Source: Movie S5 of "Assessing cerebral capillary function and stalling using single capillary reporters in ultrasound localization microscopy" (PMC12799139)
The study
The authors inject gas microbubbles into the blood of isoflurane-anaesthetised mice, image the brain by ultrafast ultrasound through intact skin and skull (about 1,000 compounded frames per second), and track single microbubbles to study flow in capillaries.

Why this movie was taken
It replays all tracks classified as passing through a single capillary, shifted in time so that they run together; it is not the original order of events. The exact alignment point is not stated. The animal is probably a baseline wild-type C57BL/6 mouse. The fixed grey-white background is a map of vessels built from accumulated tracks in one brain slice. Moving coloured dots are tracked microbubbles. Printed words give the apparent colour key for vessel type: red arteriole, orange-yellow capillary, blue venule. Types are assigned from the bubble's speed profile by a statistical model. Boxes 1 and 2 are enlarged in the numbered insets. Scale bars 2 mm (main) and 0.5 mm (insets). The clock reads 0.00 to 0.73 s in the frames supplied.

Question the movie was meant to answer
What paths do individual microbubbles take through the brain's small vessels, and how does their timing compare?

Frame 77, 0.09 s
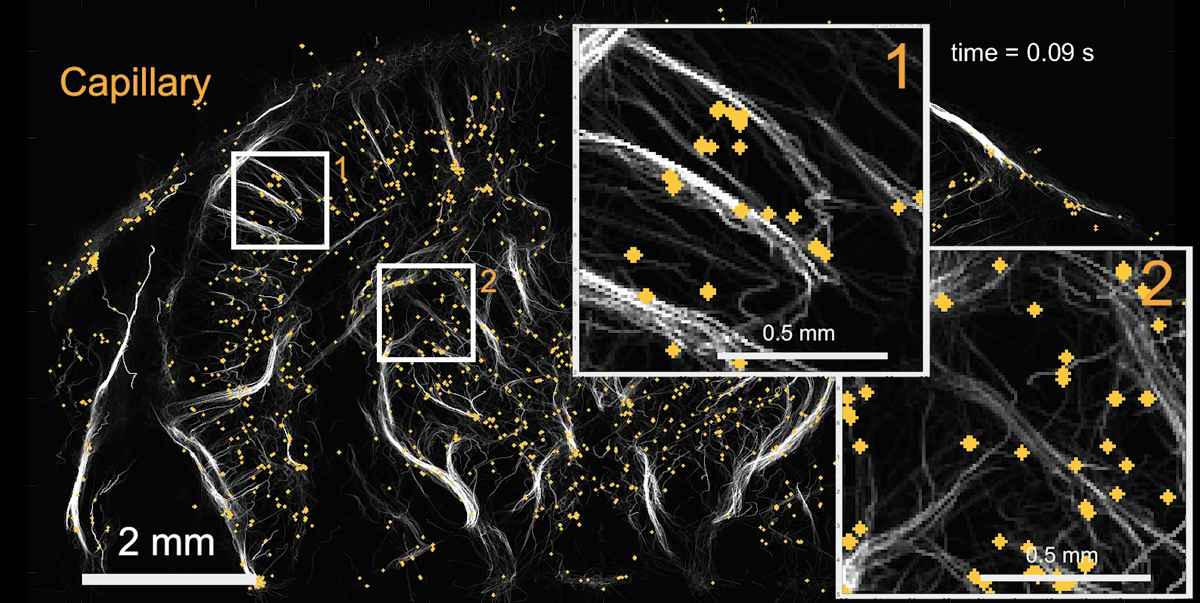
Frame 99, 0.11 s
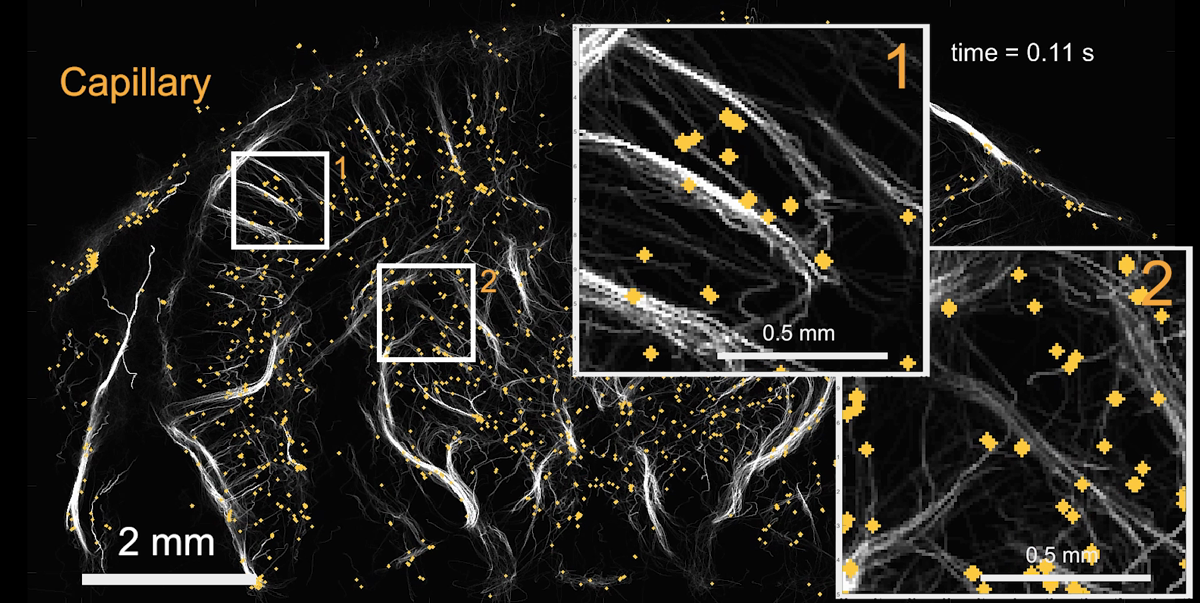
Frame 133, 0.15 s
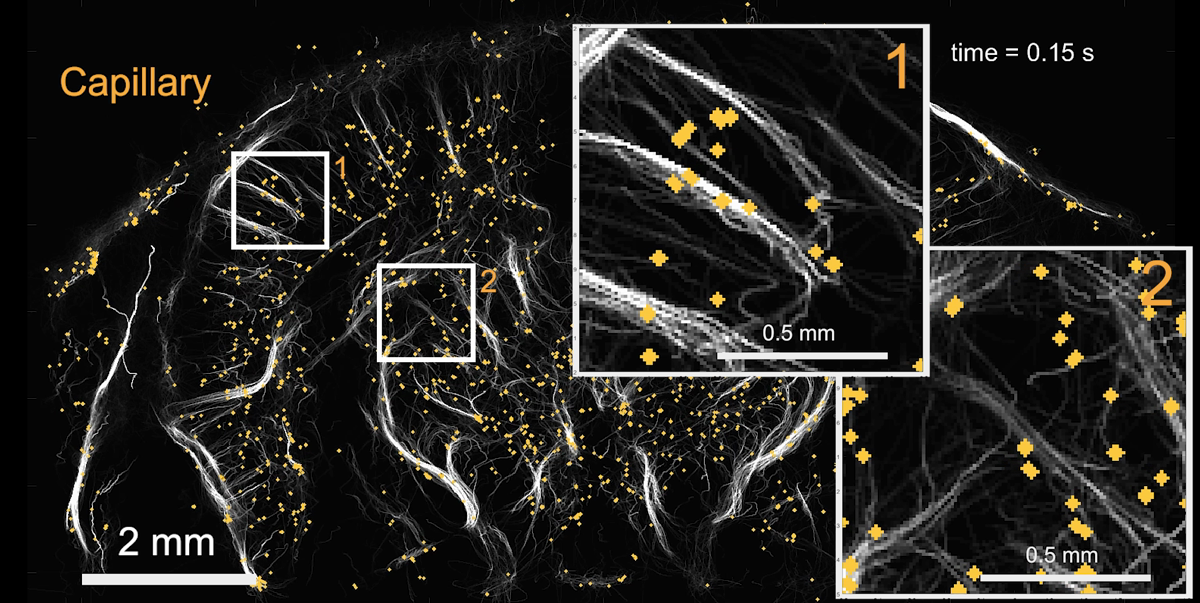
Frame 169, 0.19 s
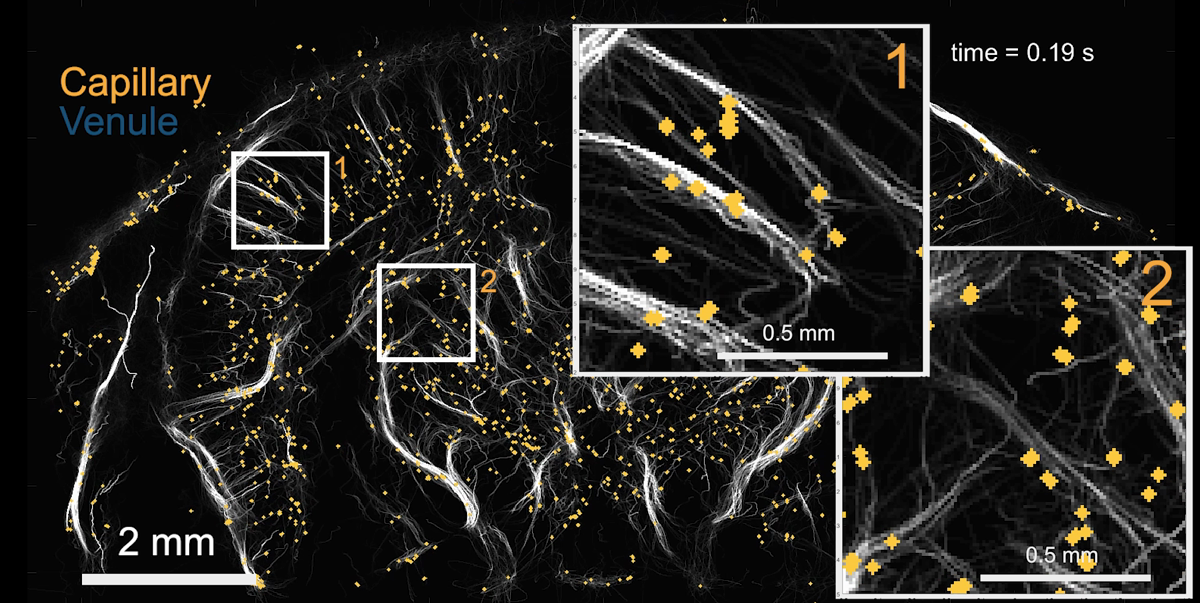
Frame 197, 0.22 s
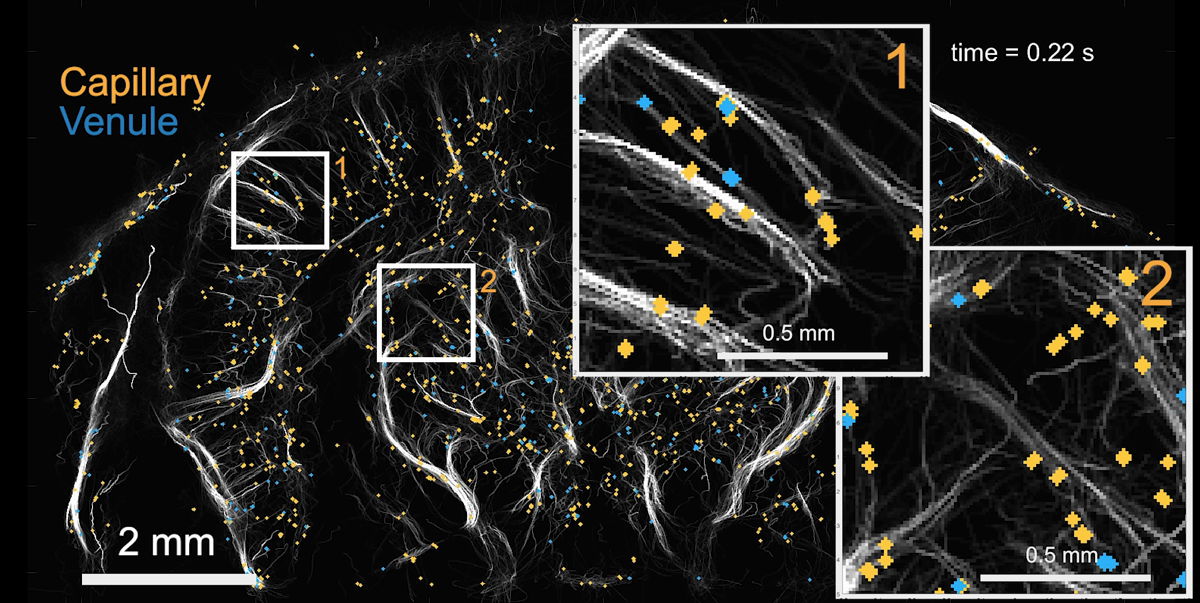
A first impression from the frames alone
One small capillary site is occupied for nearly the whole replay, longer than the three late bubbles alone suggest. Seen: one or two capillary bubbles are already at or beside this site from about frame 76. More gather from along the inset edge around frames 227-246, three then shuffle within about 0.08 mm for much of the replay, and the last leave around frames 604-623. Inference: successive passages slow at one place, which suggests a persistent property of the route (narrow or poorly driven segment, leukocyte- or red-cell-prone site, or a vessel turning through the slice). The back-and-forth shuffling without net progress resembles localisation noise around a nearly stationary bubble, so the three markers may be repeated tracks of one stalled bubble.

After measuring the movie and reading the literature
Three lingering bubbles are probably one bubble replayed
Three markers that seem to crowd one tiny brain vessel follow the same path at fixed delays, so they are most likely one slow bubble recorded three times, not a vessel that keeps holding up passing bubbles.

The test that would settle this, raw bubble timestamps, is not in the movie. What follows is one site, three markers, one animal's replay.

The first reader saw a site at the lateral edge of box 2 occupied through most of the replay, and suggested a vessel that repeatedly slows bubbles or one stalled bubble tracked several times. The occupancy is real, from about frame 55 to 613-621.

The three markers do not shuffle independently. The second repeats the first 102 frames later and the third about 191 frames later, to 2-3 pixels (under one display lattice step) against 11 at other delays. The delay is steady in 15 of 16 blocks; one block fits poorly. Image self-overlap, which needs no tracking, peaks only at those delays. The first marker's entry and exit, outside the main fit, recur too. Elsewhere, stretches that share a route do not match this well over 90 frames (0 of 20 against 13 of 17 here), but short stretches often do, so only the long match is informative.

I conclude, at about 88%, that this is one bubble recorded three times. Methods offer a possible route: 6 s windows sliding by 1 s, overlapped detections 'not taken into consideration'. That cause is untested. The delays are not the window step; I infer that they reflect where the statistical model placed capillary entry. The colours fit: one stretch is red in one copy and yellow in two, and a later jump is yellow in two and blue in the third.

A second route, in box 1, also repeats, at 80-84 frames: 8 of 42 tracklets, none in the time-reversed control. In box 2 only pieces of this site do, 4 of 43. Most tracklets have no lagged partner, so copying is not general among those I could score; exact overlays and short lags would escape this test.

The long occupancy is then largely overlap of passes lasting about 0.5 s, which is long but within the paper's range (Fig. S2). Nothing here demands a plug or leukocyte, and neither was tested. The first marker is not stationary: it travels about 0.1 mm before turning back. Copied tissue motion or noise cannot be excluded.

The paper does not report this. Fig. S6 reads near-identical trajectories as preferential channels; my result raises, without showing, that some such pairs could be duplicates. Repeated stalling of particular capillaries is known from two-photon work, and this site adds no evidence for it. It is best scored as a processing artefact.

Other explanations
1. Different bubbles successively slowed at one persistent slow capillary (reader's main inference): ~0.08. For: all three share a route, and the paper argues for preferential channels (Fig. S6). Against: pace and reversals are shared too, lag steady within ~4 frames in 15 of 16 blocks; elsewhere, 0 of 20 route-sharing 90-frame windows match that well, though that control is small and the linking fragmentary.
2. Localisation noise around one stationary bubble (reader's second inference): the 'repeated tracks of one bubble' half is supported; 'stationary' is not, for A (108 um net travel by frame 391, rising MSD). But A returns to 36 um from its start, and copies share raw data, so noise and tissue motion would be copied and cannot be separated from true motion.
3. Shared cardiac or breathing motion: ~0.02. No repetition within one marker's path; only two overlap peaks. The ~0.11 s lag is close to a mouse heartbeat, which I could not test further.
4. Leukocyte or red-cell plug: untested.
5. Vessel turning through the thick slice: untested; compatible with the best explanation.

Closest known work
PMC12799139 (source, opened): same data. Fig. S6 reports near-identical trajectories as preferential paths; the text I read does not test whether a pair is one bubble counted twice. What is left as new: at one site (and one route in inset 1) such repeats have a fixed lag and conflicting labels. PMC11261989 (preprint, opened by keyword): a sliding window of 4 buffers on 6 stacks; the passages returned do not mention duplicates. PMC10495839 (opened by keyword): a subset of capillaries stalls repeatedly under two-photon imaging, the biological precedent for the reader's idea. PMC12933029 (commentary) could not be opened. Search for duplicate tracks: nothing on point by title or opening; none of those opened.

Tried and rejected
Nearest-neighbour linking with pairwise lag (9 forward against 0 reversed, RMS <4 px, 489 pairs) missed the known triple and plotted badly. One inset 1 pair there seemed to diverge; raw detections shifted by 82 frames overlay on past that point, so I take the divergence to be a linking swap. Replaced by joint beam search, then by tracklets scored against raw detections, which does find the triple. The 40-frame same-route test was rejected as non-discriminating. Late C identity (after ~515) was not used. Main-panel markers were too coarse to track. Absolute speed was not used because the lattice inflates path length.

